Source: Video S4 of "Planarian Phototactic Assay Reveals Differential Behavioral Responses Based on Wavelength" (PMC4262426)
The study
The authors test how intact, asexual planarian flatworms (Schmidtea mediterranea, 6-9 mm long, starved at least a week) behave towards light of different wavelengths, from ultraviolet to infrared. Earlier planarian work mostly used white light, which the worms are known to move away from.

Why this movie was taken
It is one trial of an assay in which a small spot of laser light is put in the path of a moving worm; this trial uses the green laser (nominal 532 nm). Red and UV lasers were used in other trials. A single worm travels on the bottom of a 100 mm Petri dish of worm water, over white paper that makes the spot visible, under dim brightfield light on a stereomicroscope. A pinhole gives a spot about 2.5 mm across, aimed about one spot diameter ahead of the worm. There is no fluorescent marker; green in the image is the laser light. Single panel; no clock or scale bar is visible in the frames supplied, and the frame interval is not stated.

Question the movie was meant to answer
What does the worm do, in path and body movement, when a green light spot is placed ahead of it?

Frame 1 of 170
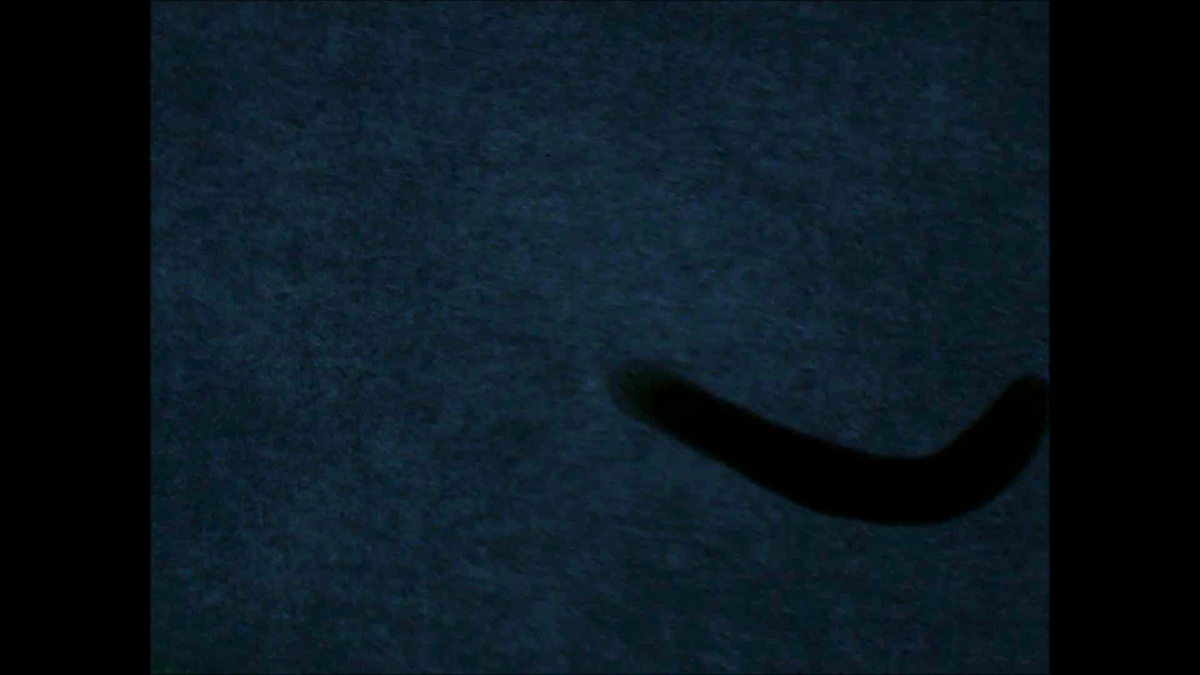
An intact planarian lies on the dish floor under dim light, before any laser spot is visible ahead of it, so this frame shows its undisturbed state. Planarians normally glide: cilia on the ventral epidermis beat against secreted mucus and carry the worm forward without obvious body waves, while body-wall muscle bends the head and trunk to steer. Light is sensed mainly by two dorsal eyes, each a pigment cup shading opsin-bearing photoreceptor neurons. The cup makes each eye directional, and its axons run to the bilobed brain, which can compare the two sides and drive a turn through the ventral nerve cords. Other work also describes light responses outside the eyes, especially to UV.

The thinner, more translucent end facing open ground is probably the head, though one frame cannot show direction of travel, and the eyes are lost in the silhouette of the opaque, pigmented body. The trunk is elongated and smoothly bent, with no local constriction or bunching, which fits gliding along a curved path rather than muscular escape. The trial asks whether green light is detected and aversive enough to make the worm stop, contract or turn its head, or whether it glides straight in.

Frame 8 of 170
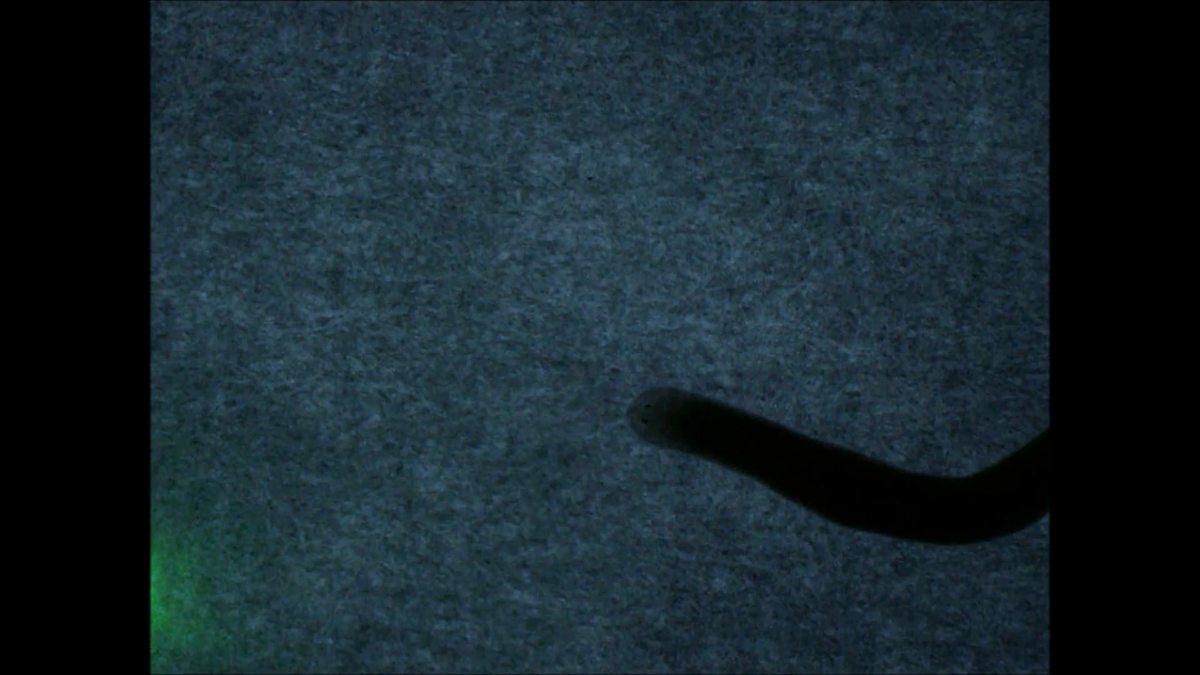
The worm is already gliding, and it shows no avoidance as the green spot appears at the edge of the field, well ahead of the head and to one side. Two small dark dots, probably the eyes' pigment cups, can now be made out near the tip of the translucent end, which supports the earlier guess that this is the head.

The whole scene jumps once in this interval because the dish is moved: the floor texture slides backward farther than the worm does. Measured against the floor, the head advances by about a twentieth of the body length, and the trunk slides forward through its own bend without bunching. That fits ciliary gliding along a curved path, with no withdrawal.

The head also straightens, its eye line rotating by roughly 15 degrees toward the side where the spot appears. Body-wall muscle on the inside of its earlier bend is probably relaxing. The eyes face open ground and could detect light scattered from the spot, but the dish movement is an equally possible influence, and the turn is in the wrong direction for avoidance. Each image is held for about six frames, so only one real change is sampled here.

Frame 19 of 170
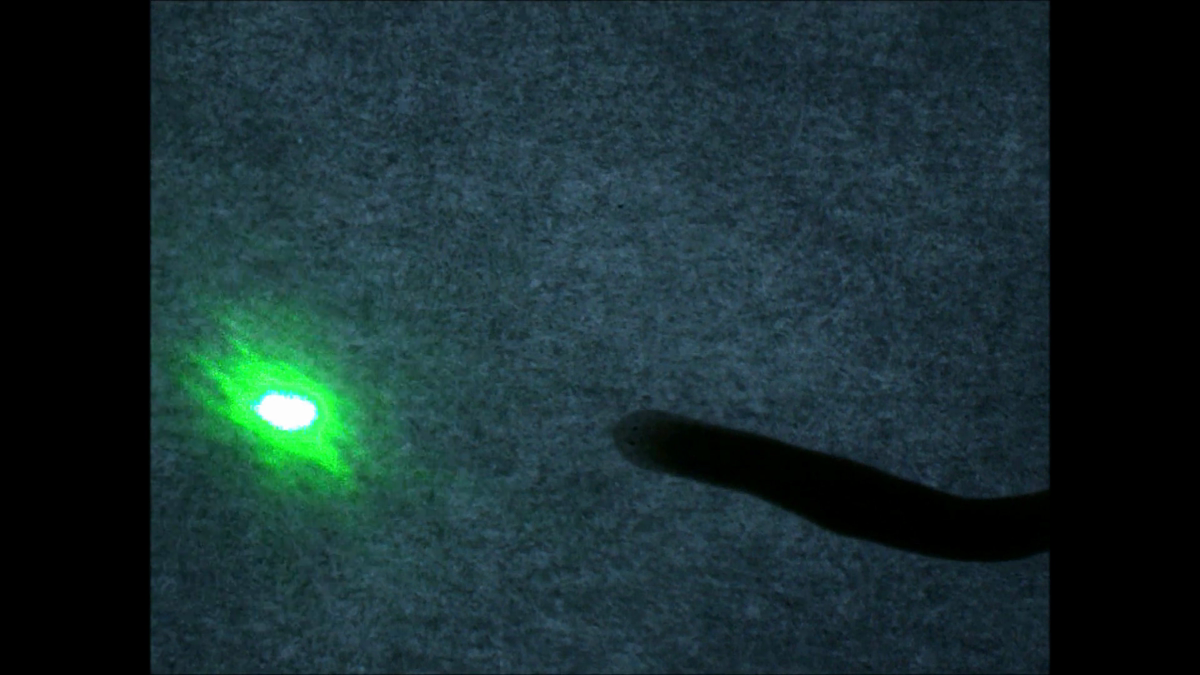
The worm glides at the spot at full pace, with no sign yet of avoidance. In the field it seems almost stationary and drifts slightly sideways, but the floor texture slides backward by the same kind of amount, so this is the dish being moved. Against the floor the head advances about 4 percent of body length in each of the two updates, and the sideways drift largely disappears.

The head's heading changes by only a few degrees while the experimenter brings the spot inward until it lies almost directly ahead. The trunk slides through its bend and the bend opens, without bunching, and the anterior keeps its smooth outline. This fits ciliary propulsion with gentle muscular straightening.

Dark floor still separates the head from the bright spot, so the eyes probably receive only dim scattered light. The photoreceptors may already be responding, but any signal has not produced a visible turn or a change of pace.

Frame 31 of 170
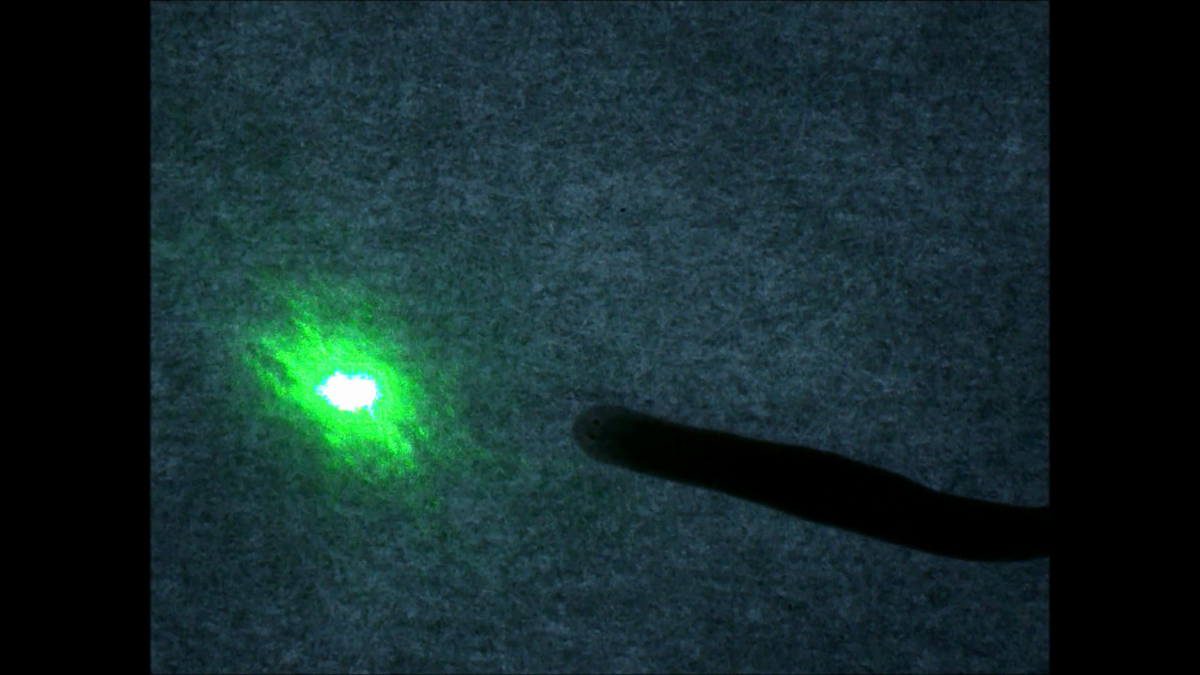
The worm keeps gliding toward the green spot, with no visible stop, withdrawal or turn. The floor texture is now almost still, so the head's two steps forward are the worm's own. The first is about a third shorter than the second, which could be uneven sampling or a brief change of pace. The trunk slides through nearly the same curve on the floor while that curve gradually opens, and the outline stays smooth, without bunching or travelling waves. That fits ciliary propulsion with body-wall muscle gently straightening the trunk, although some lengthening cannot be excluded because the rear is out of view.

The gap closes from both sides, because the experimenter also brings the spot nearer and then backs it off slightly. The two eye dots remain side by side across the head, which faces within about 10 degrees of the spot. Both eyes probably receive similar, increasing scattered light, giving the brain little left-right difference to steer by. The light may still be below the avoidance threshold, or the response may not yet have developed; the head has not entered the bright halo.

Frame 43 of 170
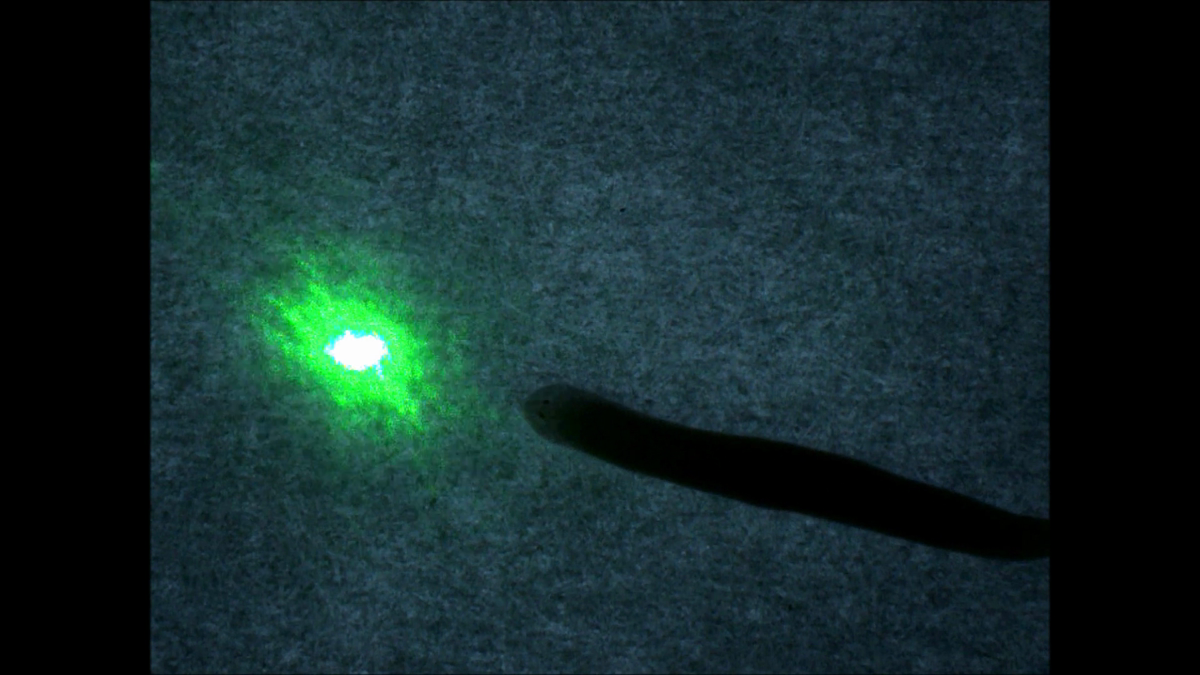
The worm keeps gliding toward the spot, and still shows no stop, recoil or turn away. Its head advances about as far along the body axis in each of two updates, so there is no sign of slowing. The rear trunk in view is now narrower and straighter, probably because a tapering posterior is following the head. That favours whole-body ciliary transport over stretching of the front, which the last note could not exclude.

The head bends by about 10 degrees toward the spot's side in the first update and straightens again in the second, presumably through mild, brief asymmetric contraction of body-wall muscle. This is not evidence of attraction: gliding planarians often sway the head, and the experimenter moves the spot the same way, so that it ends almost exactly on the head's heading.

The gap to the spot's centre shrinks by roughly a fifth, leaving the eyes near the faint outer glow. Their photoreceptors are probably receiving more light, about equally on the two sides, and any signal has yet to redirect steering or interrupt gliding.

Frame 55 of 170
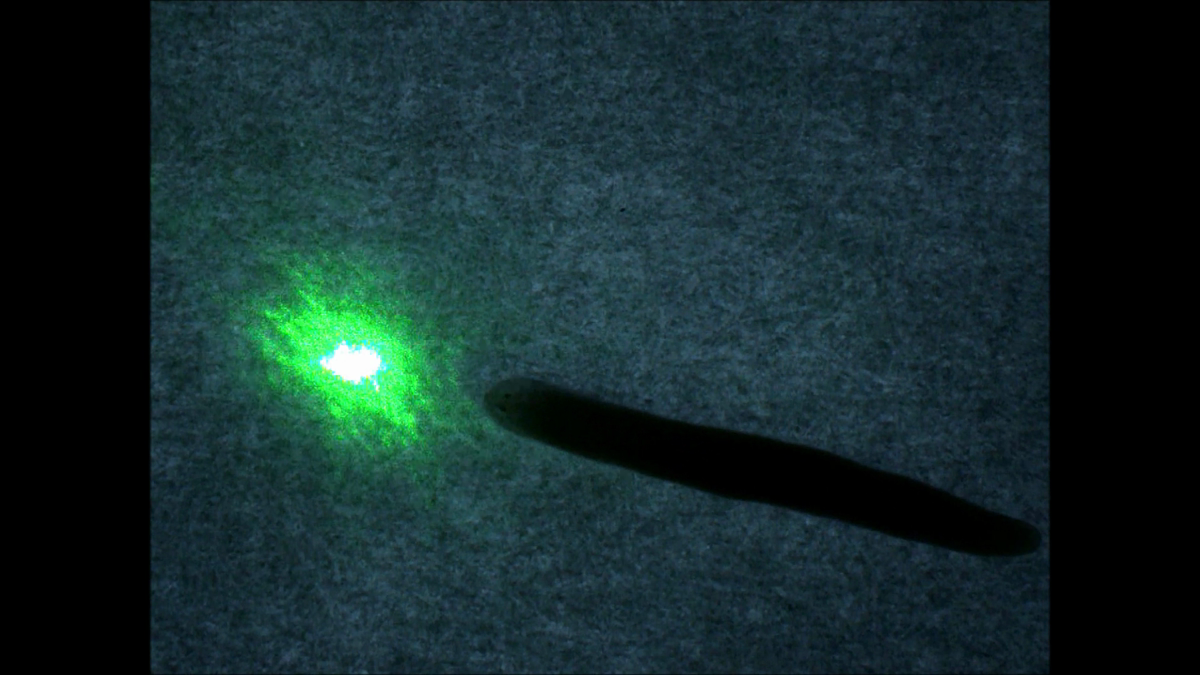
The worm is still gliding toward the spot, with no stop, recoil or clear turn. Its rounded tail tip has now come into view behind the advancing head. Front and rear have both moved forward, which supports the earlier reading of whole-body ciliary transport rather than stretching of the anterior.

The head's second step forward is about a third shorter than its first. An equally short step came at frame 25, with longer steps since, so uneven sampling explains it better than slowing near the light. The head keeps its heading within a few degrees and the body lies nearly straight, with no bunching that would indicate strong muscle contraction.

The distance to the spot's centre falls by about another fifth, even though the experimenter backs the spot off slightly and keeps it near the worm's long axis. Faint light now reaches the floor beside the head, so photoreceptor input is probably rising. The two eyes lie almost equally far from the spot, leaving little left-right difference to direct a turn.

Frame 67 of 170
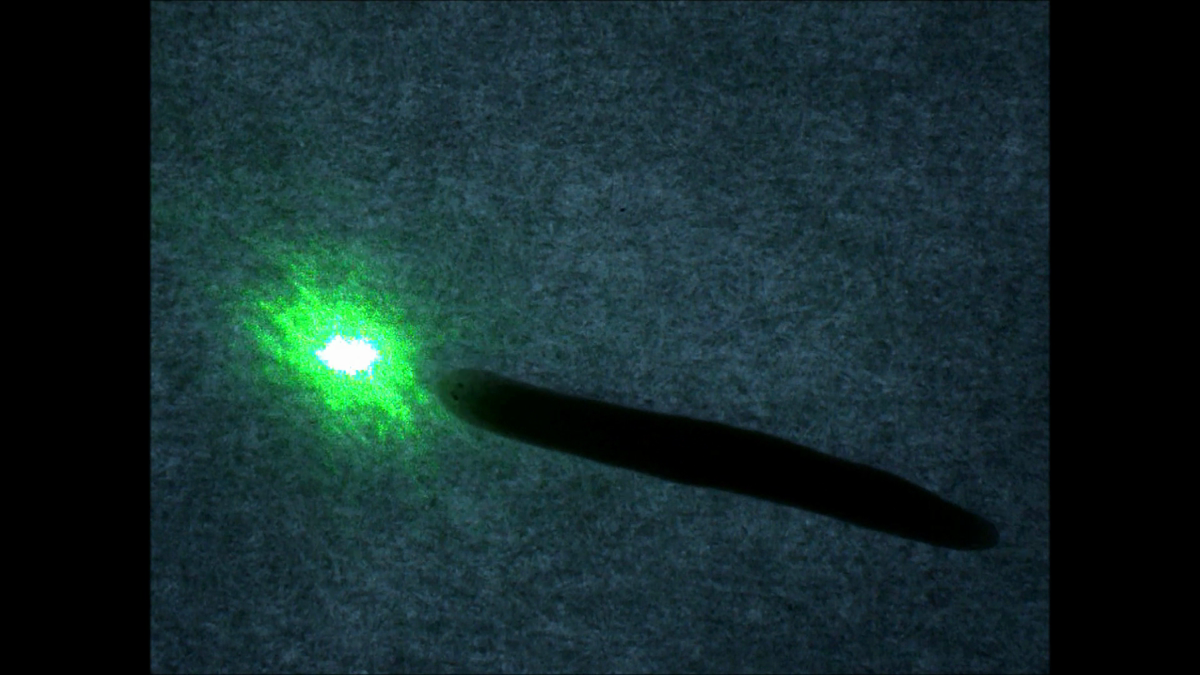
The worm is still gliding at the light, and its head has now reached the edge of the bright halo without a stop or recoil. The eyes advance equally far in both updates, so the head is not slowing, and the tail keeps pace in the one update where it can be followed in full view. Body length changes by only about 1 percent there, so cilia are still carrying the whole animal, with no strong longitudinal muscle contraction.

The head makes a clear side-to-side swing. It first narrows and rotates about 15 degrees, so that the spot lies off its axis, then broadens and rotates back slightly farther than it came, facing almost straight at the spot. This could be a weak, aborted avoidance movement. In another planarian, gliding heads sway spontaneously by a similar angle, and such sways help animals sense light lying straight ahead, where the two eyes receive equal input (PMC6155068). The movement therefore cannot be assigned to light, but it may be sampling it.

The distance to the spot's centre falls by about a quarter, and the floor beside the head is now distinctly lit. Photoreceptor input is probably rising steeply, but any aversive signal has not yet redirected the body.

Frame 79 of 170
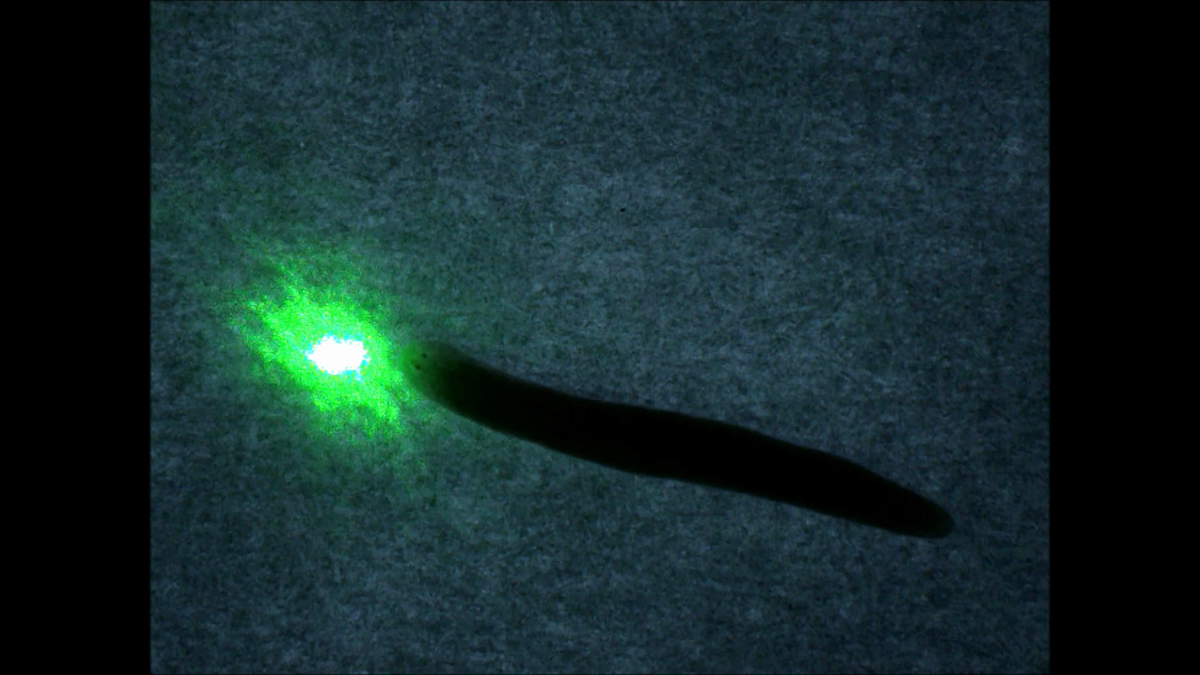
The worm's head reaches the bright light without stopping, and its front end now bends enough to suggest the start of a turn. In two successive updates the anterior swings further to the same side, the one toward which it was already bending. Judging by the two eye dots, the head no longer faces the spot but points slightly past it, probably through stronger body-wall muscle contraction on the inside of the bend.

The head tip is visibly lit for the first time, and the eye on the outside of the bend is now nearer the spot. The photoreceptors are therefore probably receiving much stronger and less equal input, which the brain could use to steer. The swing began before the tip was clearly lit, though, so exploratory steering remains possible.

The tail keeps advancing at a similar pace and body length barely changes, so ciliary gliding continues without recoil. The distance to the spot falls by nearly a third, although the experimenter first backs the spot off.

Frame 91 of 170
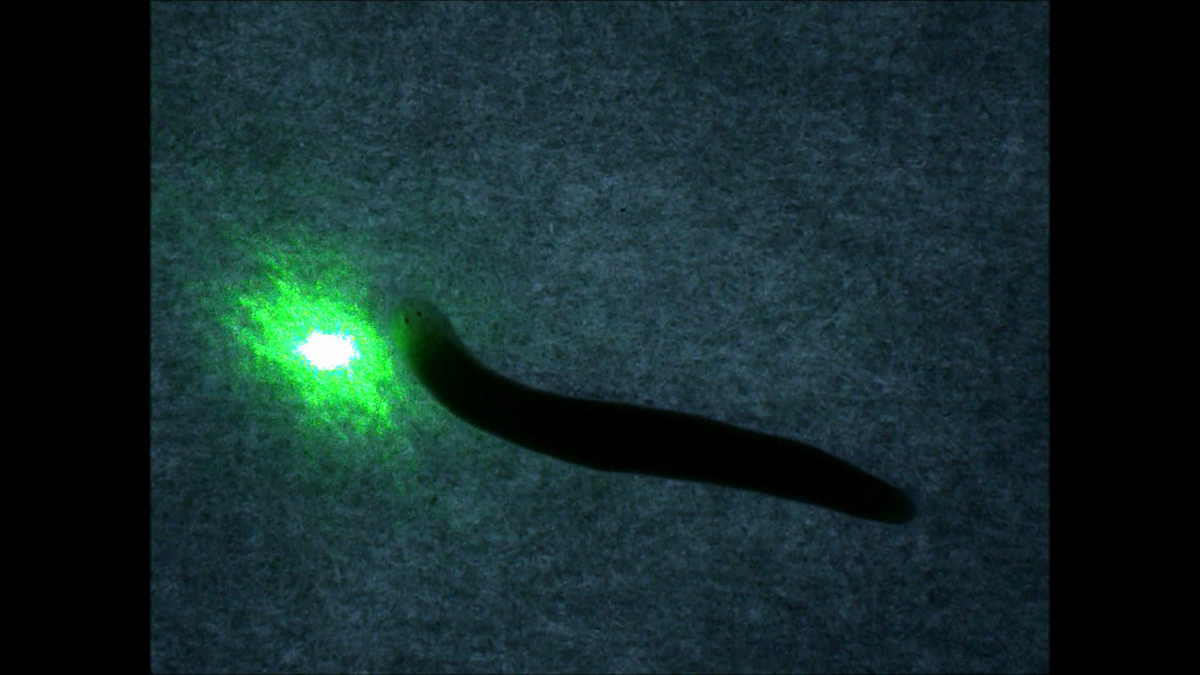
The worm now makes a clear turn away from the green spot's centre, steering around it instead of stopping. The head swings further in the direction it had already begun to bend, by about 30 degrees over two updates. The two eye dots now lie across a head pointing past the halo, its flank along the halo's edge. That sharp but smooth bend fits stronger longitudinal muscle contraction on the inside of the curve.

The outer side of the head is lit, so the eye there probably faces the spot while the other is partly shaded by its pigment cup and head tissue. The brain could use that difference to sustain the turn. The swing speeds up after the head is clearly lit, which strengthens the case for light avoidance, though exploratory steering, extraocular sensing and warming are not excluded. The eyes come no closer to the spot's centre, partly because the experimenter draws the spot back slightly in the first update.

Head and tail both take a short step and then a longer one, matching the uneven sampling seen before, and body length is roughly constant. Ciliary gliding therefore continues while muscle redirects the front. The rear of the trunk has not yet followed.

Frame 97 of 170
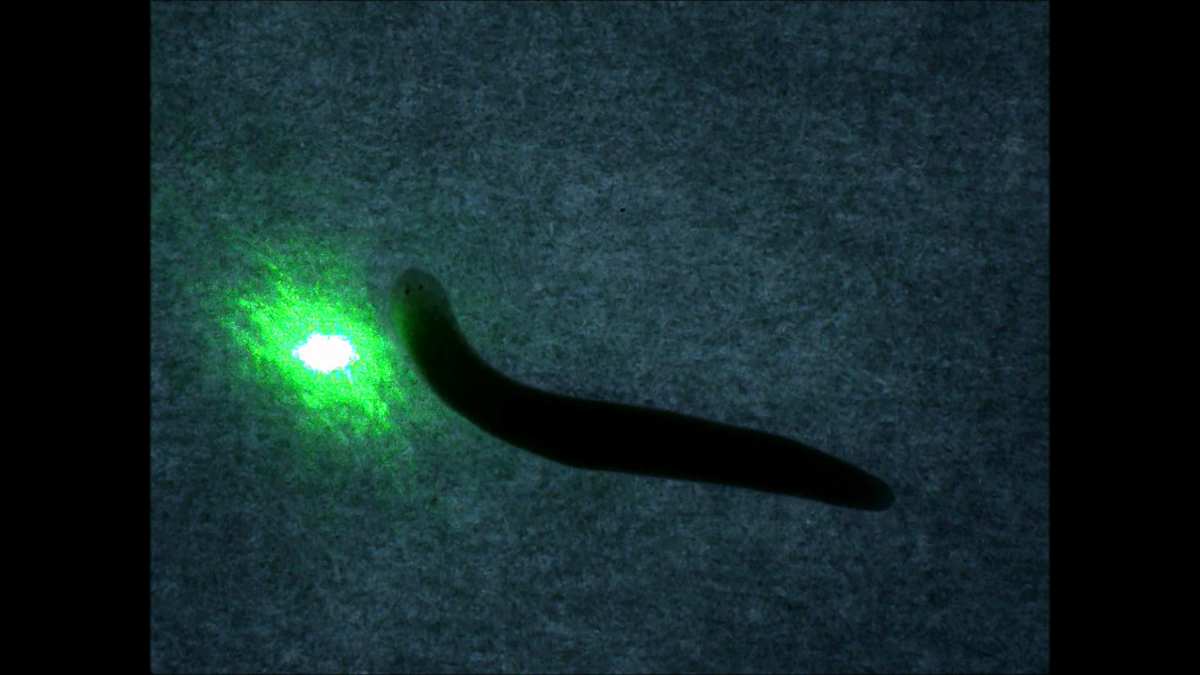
The worm is now carrying out the avoidance, gliding past the green spot as well as bending away from it. The head moves a full step forward along its new heading, and its distance from the spot's centre grows by roughly a fifth. The experimenter barely moves the spot, so for the first time the worm's own movement opens the gap.

The line through the eye dots rotates another 10 degrees or so away, so the turn is still under way while the animal travels through it. The tissue behind the head follows the curve the head had just taken, which shows the front of the trunk starting to follow. Body-wall muscle is probably holding and tightening the bend while ventral cilia drive the animal through it. The tail advances about as far as the head, with no recoil or lasting shortening.

The brightest light on the body shifts from the head tip to the flank behind the eyes, and the floor beside the head tip darkens sharply. Photoreceptor input is therefore probably falling, which would remove the drive to turn further.

